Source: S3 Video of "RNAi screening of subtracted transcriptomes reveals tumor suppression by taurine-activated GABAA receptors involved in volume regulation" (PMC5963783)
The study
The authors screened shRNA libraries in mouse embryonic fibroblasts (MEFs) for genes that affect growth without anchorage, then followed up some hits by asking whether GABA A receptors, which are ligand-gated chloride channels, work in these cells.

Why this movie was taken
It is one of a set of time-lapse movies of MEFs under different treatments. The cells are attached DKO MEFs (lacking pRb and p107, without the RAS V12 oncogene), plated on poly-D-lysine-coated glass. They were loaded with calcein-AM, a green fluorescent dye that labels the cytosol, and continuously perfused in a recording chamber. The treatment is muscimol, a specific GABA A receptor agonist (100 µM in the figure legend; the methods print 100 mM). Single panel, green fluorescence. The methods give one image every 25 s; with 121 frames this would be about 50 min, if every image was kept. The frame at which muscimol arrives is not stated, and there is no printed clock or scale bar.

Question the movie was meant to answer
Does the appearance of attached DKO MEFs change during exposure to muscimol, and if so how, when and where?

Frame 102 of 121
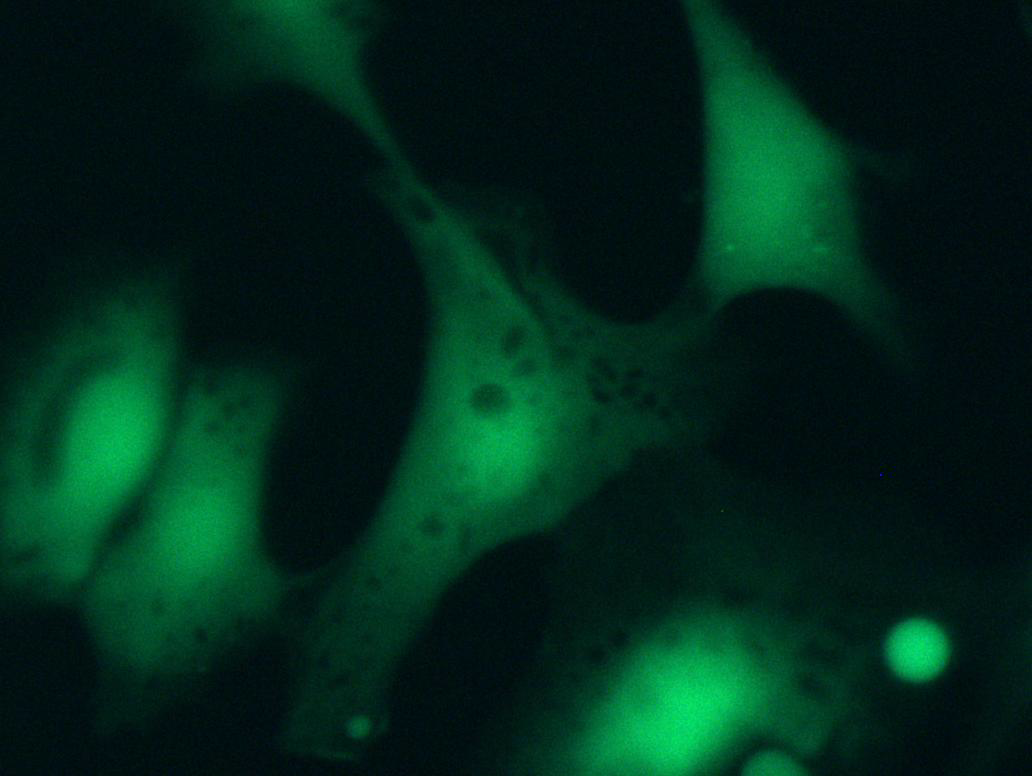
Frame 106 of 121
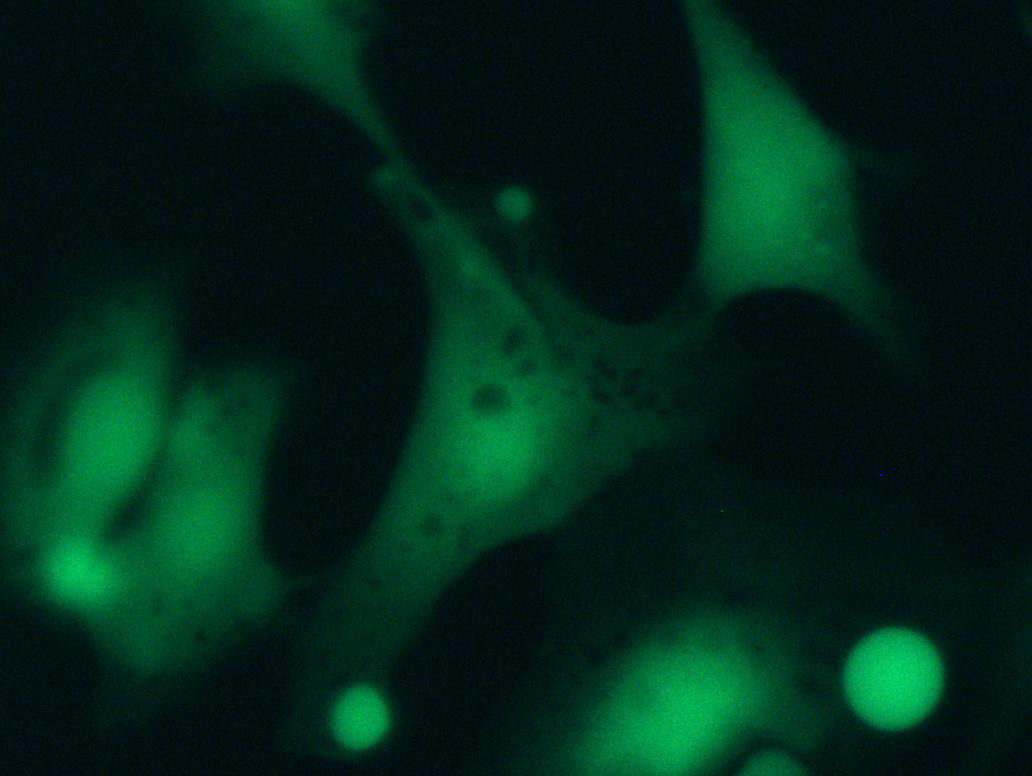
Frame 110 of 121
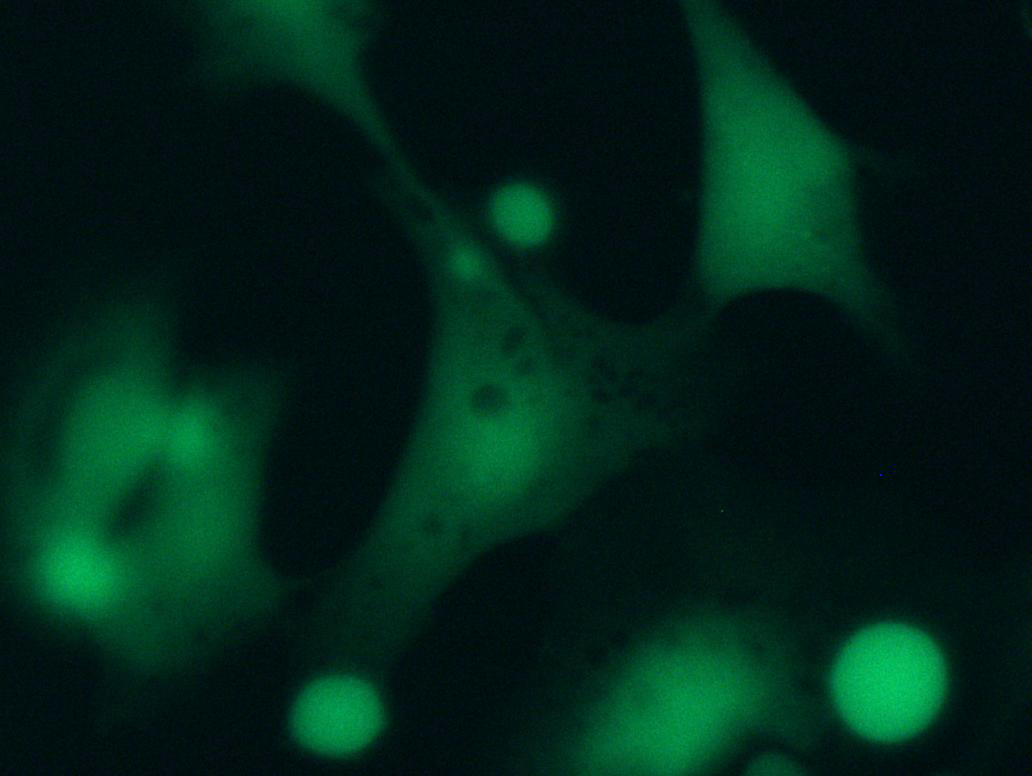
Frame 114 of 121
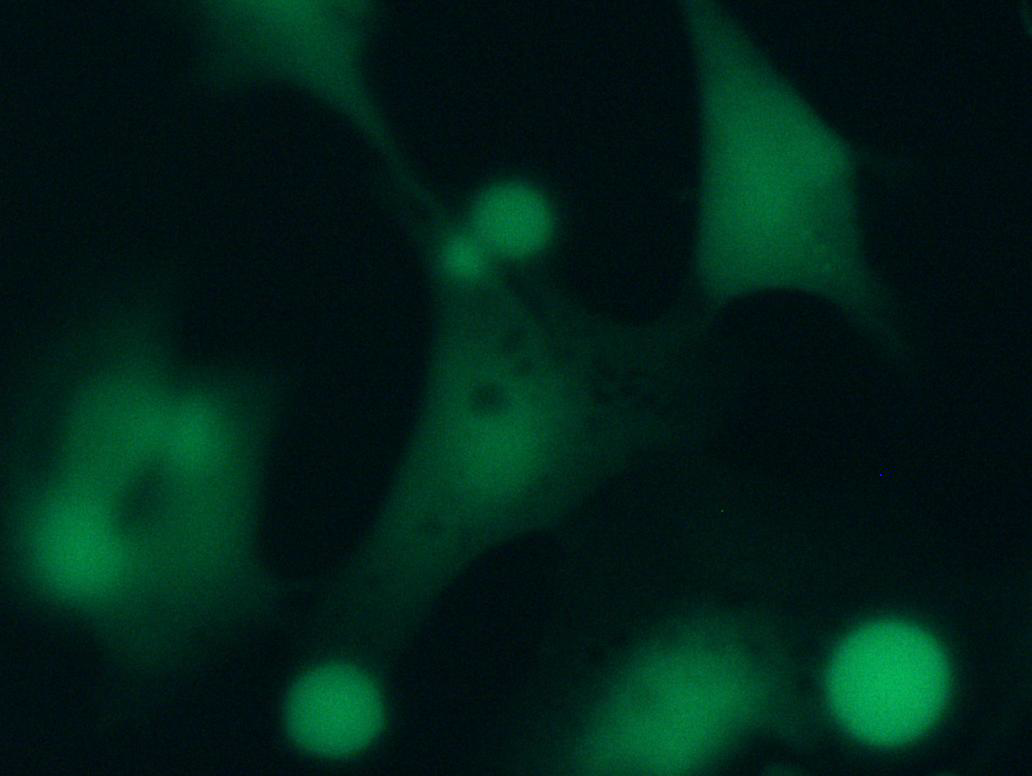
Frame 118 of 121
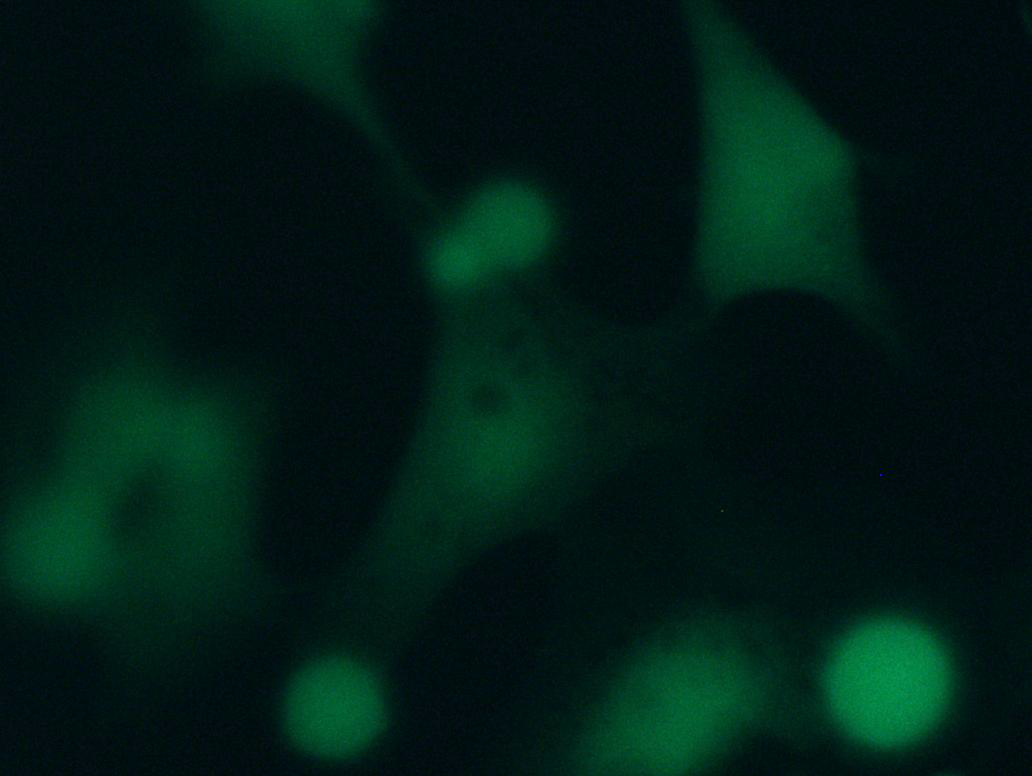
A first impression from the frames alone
The bleb-free cell also responds: its domed profile becomes a nearly uniform, sharp-edged polygon. Seen: early on, this cell has a bright thick centre shading into dim edges. From about frame 97, and clearly by 106-118, its signal is almost flat up to distinct edges, and the fine processes on its flank are hard to see. Puncta also become indistinct by about frame 110. Inference: it may swell evenly at its margins, or redistribute cytosol, without losing membrane-cortex attachment. It would then be a non-blebbing responder and not a cell lacking the receptor or the chloride drive. Dye loss and defocus are alternatives, but uniform dimming alone would not flatten a normalised profile.

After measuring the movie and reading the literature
A cell without blebs also changes shape
While its neighbours grew big round blebs during treatment with a chloride-channel-opening drug, the one fibroblast with no visible bleb filled out along its side edges, which suggests, but does not prove, that it swelled too and was not simply unresponsive.

Attached DKO fibroblasts given muscimol push out large round blebs, first seen at about frames 95-97. One cell, at upper right, shows none within the field. Does it ignore the drug, or respond differently? Height, volume, cortex and leak were not measured and cannot be from this movie, so any mechanism below is inference.

The shape change is real in this one cell (1 of 1). Its side margins gain on the bright core: 0.34 to 0.61 at upper right, 0.41 to 0.64 at right, 0.24 to 0.44 at left, departing from baseline at frames 95-103. Between frames 91 and 111 the core loses 30%, the upper-right margin holds and the left brightens. Over 16-24 frames the gain exceeds any earlier window; over 8 it does not.

The first reader's wording is too strong. Margins remain dimmer than the core, and top, bottom and lower-right do not gain. The right edge steepens, which blur cannot do; the left edge softens, and blur could produce much of its gain. The flank process merely dims with the cell. Saturation and drift are excluded.

The change goes with responding conditions. In movies with gabazine, with L655,703 and with RAS, 14 of 14 cells have median gains of at most 1.06 and 90th percentiles of at most 1.19; two RAS cells first looked positive, but that was stage drift. The upper-right cell reaches 1.23 and 1.80. Before blebs overlay them, three S1 cells and one S2 cell show partial gains of 1.2-1.36. The best bleb-free candidate, S1 L1, does not steepen its edge, so the full pattern is seen once. S1's treatment is uncertain, because its field is printed as taurine in Fig 4B.

Swelling on a nearly fixed footprint is the likeliest cause (0.55): thin edges thicken proportionally more than the dome. A settling dome, or a broad shallow blister at upper right, remains open. The cell loses over 60% of its signal, with decay steepening to 0.060 per frame, and the field collapses in bleb movies only. That suggests late membrane leak; hypotonic swelling permeabilises MEFs (PMC10657445). Whether firm membrane-cortex attachment spared this cell is untested.

The paper scores protrusions (Fig 5A), and the passages read do not discuss bleb-free responders. Bleb-free cells in swelling populations are known from suspended stem cells, where less blebbing went with stronger membrane-cortex adhesion (PMC4255193). What is left as new is one attached fibroblast under a GABA-A agonist: a caution that protrusion counts may miss responders.

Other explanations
1. Broad shallow bleb or blister on the upper-right flank: gain there is a bounded strip with a steeper edge. Against as sole cause: left and concave lower rim also change. 0.25.
2. Redistribution or dome settling without net swelling: fits the normalised profile equally and the side-only pattern well. 0.3. Needs height.
3. Injury (drug, light or both): swelling then membrane leak. Core decay steepens 0.004 -> 0.022 -> 0.060 per frame; field mean collapses in S3 (51.8 -> 22.9) and S2 (80 -> 31.5), not in S4, S5, S6. Compatible with swelling; 0.5 as contributor, mainly after frame 109. The non-responding movies have lower peak signal, so equal light or dye dose is not assured.
4. Uniform dye loss or bleaching alone: rejected, side ratios change while top and bottom do not; <0.03.
5. Defocus alone: rejected for the right side, but could explain much of the left-edge softening and apparent advance: blur of sigma 15-30 reproduces the left ratio (0.33-0.43). 0.07 as whole cause.
6. Saturation: rejected (0% of core). Drift: rejected.

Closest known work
Nearest: PMC4255193 (opened). Hypo-osmotic shock of suspended mesenchymal stem cells and derivatives; 18% and 38% do not bleb; volumes of blebbing and non-blebbing cells are plotted; differentiated blebbing cells swell more than non-blebbing ones; reduced blebbing is tied to membrane-cortex adhesion. Same: bleb-free cells in a swelling population. Left as new: an attached fibroblast, a GABA-A agonist, and margin filling as the visible sign, in one cell.
PMC5963783 (source, opened): same movie; blebs only.
PMC7750460 (opened): adherent CHO cells swell and bleb on an unchanged footprint; ruptures with leakage under extreme dilution.
PMC8649806 (opened): adherent HeLa volume change tracks height; models flow mainly through the top surface.
PMC10657445 (opened): hypotonic swelling of MEFs suffices for membrane permeabilisation; relevant to late dye loss.
PMC6391022 (abstract only): blebs in zebrafish germ cells grow by redistribution at constant total volume; supports rival 2.

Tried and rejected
Blur simulation at six sigmas: fails on the right, but sigma 15-30 does mimic the left-edge gain. Saturation, drift. Lag-matched null: 8-frame gain not above it. Margin metric in 5 other movies. First-pass S6 cells c and R reached 1.43-1.44 at the 90th percentile, as high as UR at frame 109; this was 4-5 px stage drift, and falls to 1.11-1.16 at frames 109-115 once aligned. S1 cells 'top' and BR dropped as 46-51% core saturated; late S1 values and most S2 values dropped as overlaid by blebs, so my earlier range of 1.4-2.2 for S1 is withdrawn. S1 L1 edge test: no steepening. Vanishing flank process rejected (proportional dimming). Puncta loss uninformative. Vacuole contrast is too weak (0.04-0.06 after frame 81) to test focus.

